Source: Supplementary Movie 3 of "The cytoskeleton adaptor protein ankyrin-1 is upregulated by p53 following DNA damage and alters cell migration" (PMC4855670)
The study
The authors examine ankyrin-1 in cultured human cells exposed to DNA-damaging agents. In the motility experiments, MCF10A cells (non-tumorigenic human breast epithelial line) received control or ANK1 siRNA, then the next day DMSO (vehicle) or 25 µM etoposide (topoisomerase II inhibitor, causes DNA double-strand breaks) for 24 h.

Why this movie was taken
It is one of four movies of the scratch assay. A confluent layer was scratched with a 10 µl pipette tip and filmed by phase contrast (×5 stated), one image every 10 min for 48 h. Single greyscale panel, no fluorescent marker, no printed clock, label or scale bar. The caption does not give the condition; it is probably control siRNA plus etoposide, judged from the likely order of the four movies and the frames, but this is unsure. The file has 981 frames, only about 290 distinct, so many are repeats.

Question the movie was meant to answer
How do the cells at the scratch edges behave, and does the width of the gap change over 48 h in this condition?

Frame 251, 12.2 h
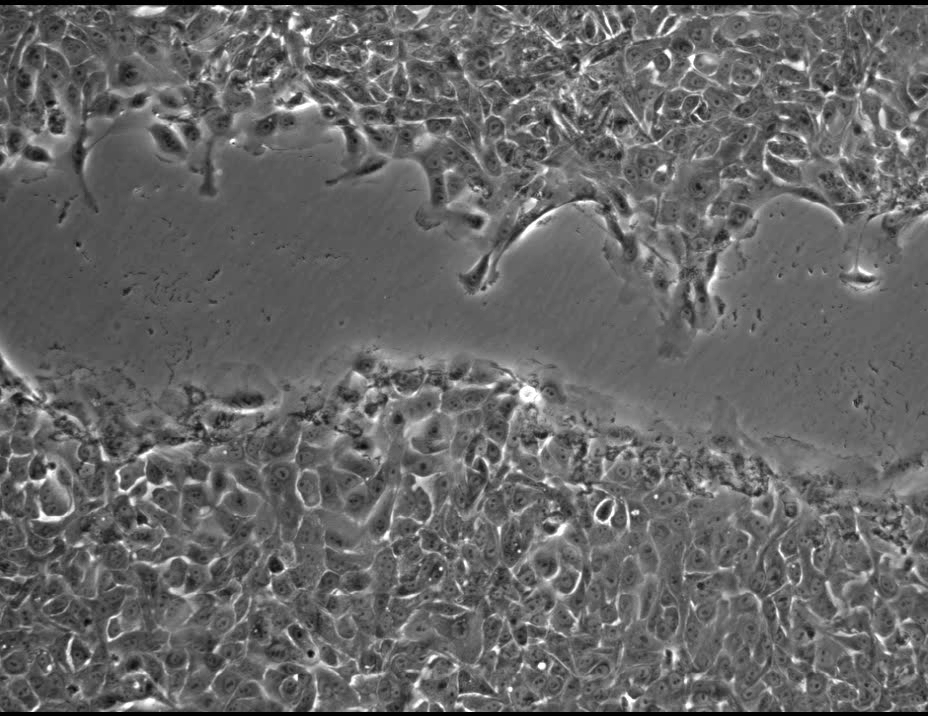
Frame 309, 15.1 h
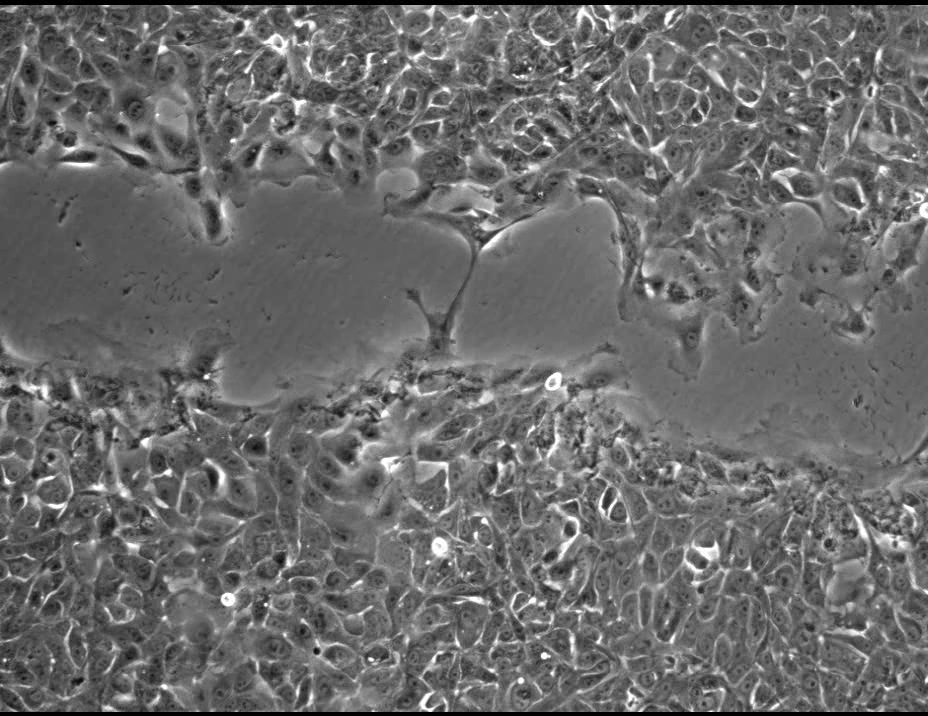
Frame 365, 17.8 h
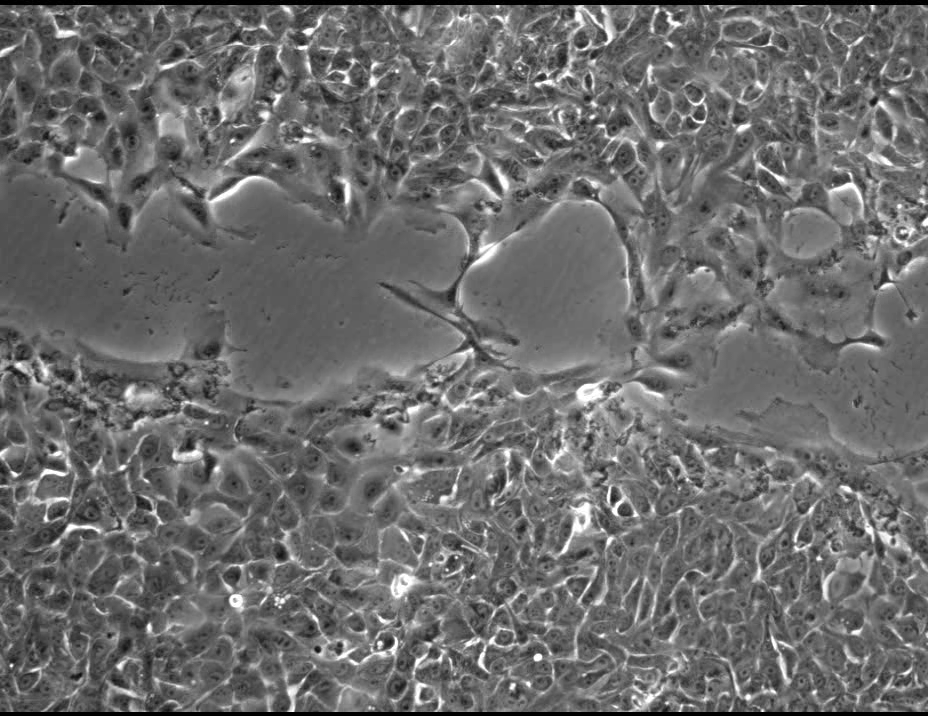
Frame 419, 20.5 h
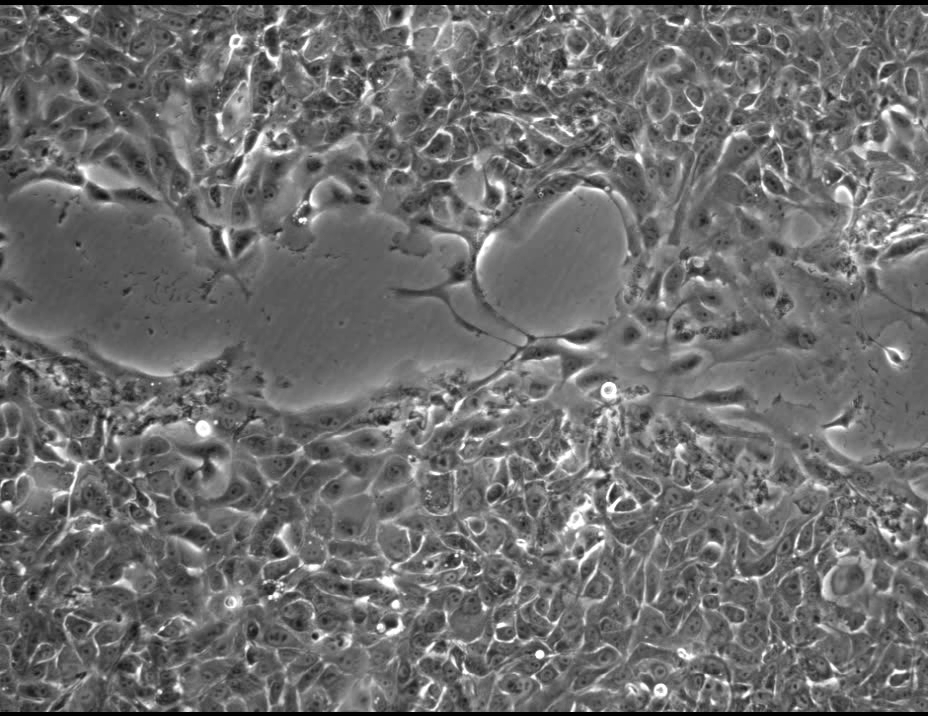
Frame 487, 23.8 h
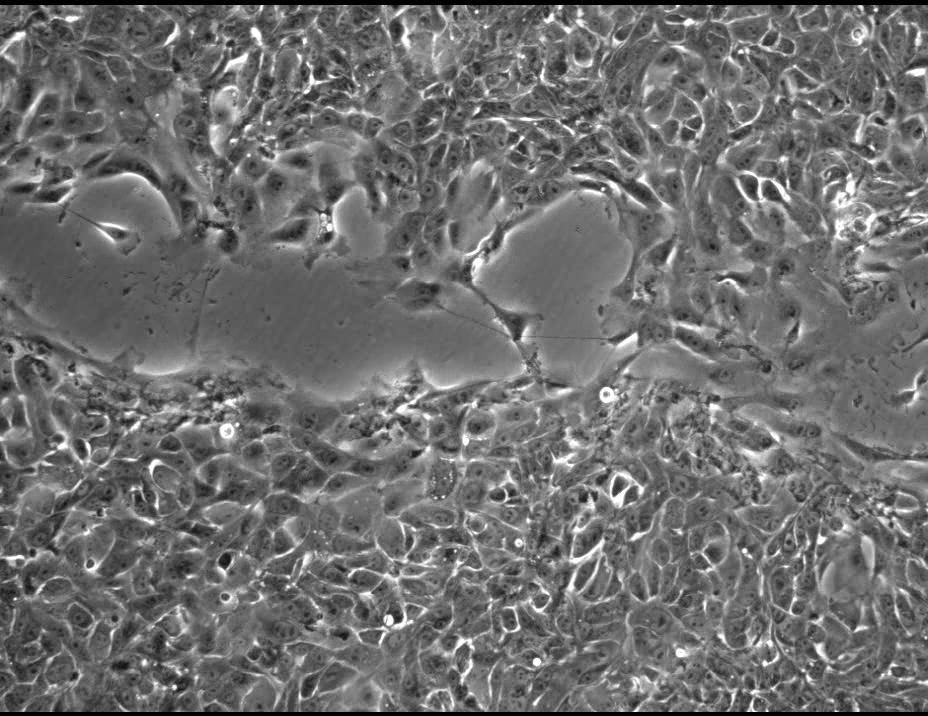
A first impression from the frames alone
The lower front nearly stops at about 12 h, so the upper sheet does most of the later closing. Seen: the lower margin advances clearly in the first 12 h, but below the central pocket it then stays near the residue belt, or slightly behind its 12 h position, until 48 h. The bridges and the main new ground come from the upper sheet or from the sides. The notes described a broad advance over residue but not this long stop. Inference: compacted residue, lower-edge contraction, early loss of polarity or a local damage effect could pin the front. This weakens the earlier suggestion that residue simply helps spreading.

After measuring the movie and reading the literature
Lower scratch edge slows at 12 hours
In one film of DNA-damaged breast cells, most of the lower edge of a scratch slows sharply at about 12 hours while the gap is still open, one stretch slides back with its debris, and other stretches move on later.

The tests that would show a cause, namely replicate fields, residue removal and force or myosin imaging, cannot be run here. The second damaged movie does not repeat the pattern, and one undamaged control meets the same slowing rule in 8 of 8 lower bands, though as its gap closes. What follows describes one movie.

A scratched sheet closes when its edges crawl in and the cells behind follow. The first reader saw the lower edge stop near 12 h and proposed debris, contraction, lost polarity or local damage. The slowing is real. Of eight bands of the lower sheet, six slow at 11.3-13.7 h, from 4.1-5.5 to at most 1.7 px/h; the two at the left do so only at 18-19 h. Dish marks exclude large stage movement at that time. Just below the central pocket the edge then stays at or behind its 12 h position. At the left it later crosses about 100 px of dish. One lower band of eight reverses by 20 px or more, as do three of eight upper bands, so reversal is not a property of the lower edge.

The upper edge does most of the closing at 12-24 h: 60 against 34 px in open columns, and 69 against 6 px at x 180-600. This order is not kept later: -5 against 19 px at 24-36 h in the 44% of columns still open. At the pocket both edges stall, and the upper sheet there slows at 10.8-11.8 h. One-sided stopping therefore does not explain why the pocket survives.

Sole pinning by debris is a poor fit. The front collected debris as it advanced; where the edge reverses, the belt goes with it; slowing extends to at least y=564. Depth alone does not exclude pinning, because a held edge can restrain cells behind. A border between remnant matrix and scraped dish remains possible. Upper cells first touch near 14.2 h, after the slowing. I favour loss of collective motion across the sheet; contraction, polarity and damage as causes are untested.

The source paper plots pooled closure and tracks. Its Fig. 5c appears by eye to show this field turned by 180 degrees. Scratch closure that slows with time is known, as are curved gaps closed by tissue tension. What remains is per-edge timing in one film, of modest interest. The decisive test is per-edge tracking over replicate fields, with debris removed or a barrier-made gap.

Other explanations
1. Residue pins the edge: about 15%. For: the slowing falls when residue is compacted at the edge, and an anchored edge can hold cells behind it. Against: the belt itself moves back at x 348-464; residue-bearing left flank continues; the upper pocket sheet slows too.

2. Front reaches the end of a residue-marked strip of remnant matrix: about 20%. For: outer residue at x 240-560 begins near y 350-400 and stall lines are at y 341-378. Against: the left front later crosses bare dish; the upper front crosses dish. Matrix was not imaged.

3. Contact with upper cells: about 5% for onset; the first tip arrives at about 14.2 h, after the slowing in 6 of 6 bands. It may pull later.

4. Drift, focus or repeats: under 3%. Left flank moves through the same frames.

5. Ordinary uneven, shape-dependent closure with no single cause: about 7% as a separate account; it overlaps with the best explanation.

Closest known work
Nearest opened: PMC4855670 (source): pooled slow, incomplete closure after etoposide, apparently including this field. Left as new: the timing per margin, in 1 movie.
PMC8064576 (opened, passages): endothelial scratches close fast, then more slowly after about 5-6 h, no DNA damage. Same: slowing while the gap is open. Differs: cell type, time, no separate margins in the passages read.
PMC4309897 (opened, passages): gaps over non-adherent surface close by actin cables and tissue tension, dependent on size and curvature. Same: concave pockets. Differs: patterned surface, keratinocytes, no damage.
PMC10514857 (opened, passages): debris is washed away after scratching; no debris pinning found in those passages.
PMC6110746 (abstract only): a leader's territory is limited by force transmission.
No search hit described one-sided slowing with residue in damaged sheets; searches were often off-topic, so this is weak evidence of absence.

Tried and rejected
Reversal as a general feature of the lower edge: rejected, 1 of 8 bands. Reversal as absent from the second damaged movie: rejected, 1 of 8 lower bands there too. Slowing as absent from undamaged cells: rejected, 8 of 8 bands in one control slow at closure. Asymmetry at the pocket: rejected, both sides stall. Upper-dominated closing through 48 h: rejected as a whole-period claim; true at 12-24 h, mainly x 180-600 outside the pocket. Contact for onset; stage drift. Right-flank late advance: withdrawn as a firm result because segmentation and flow disagree. Chained bare-patch drift after 24 h was unusable and set to zero in checks. An early flow run timed out on the fourth movie and was completed in a check.

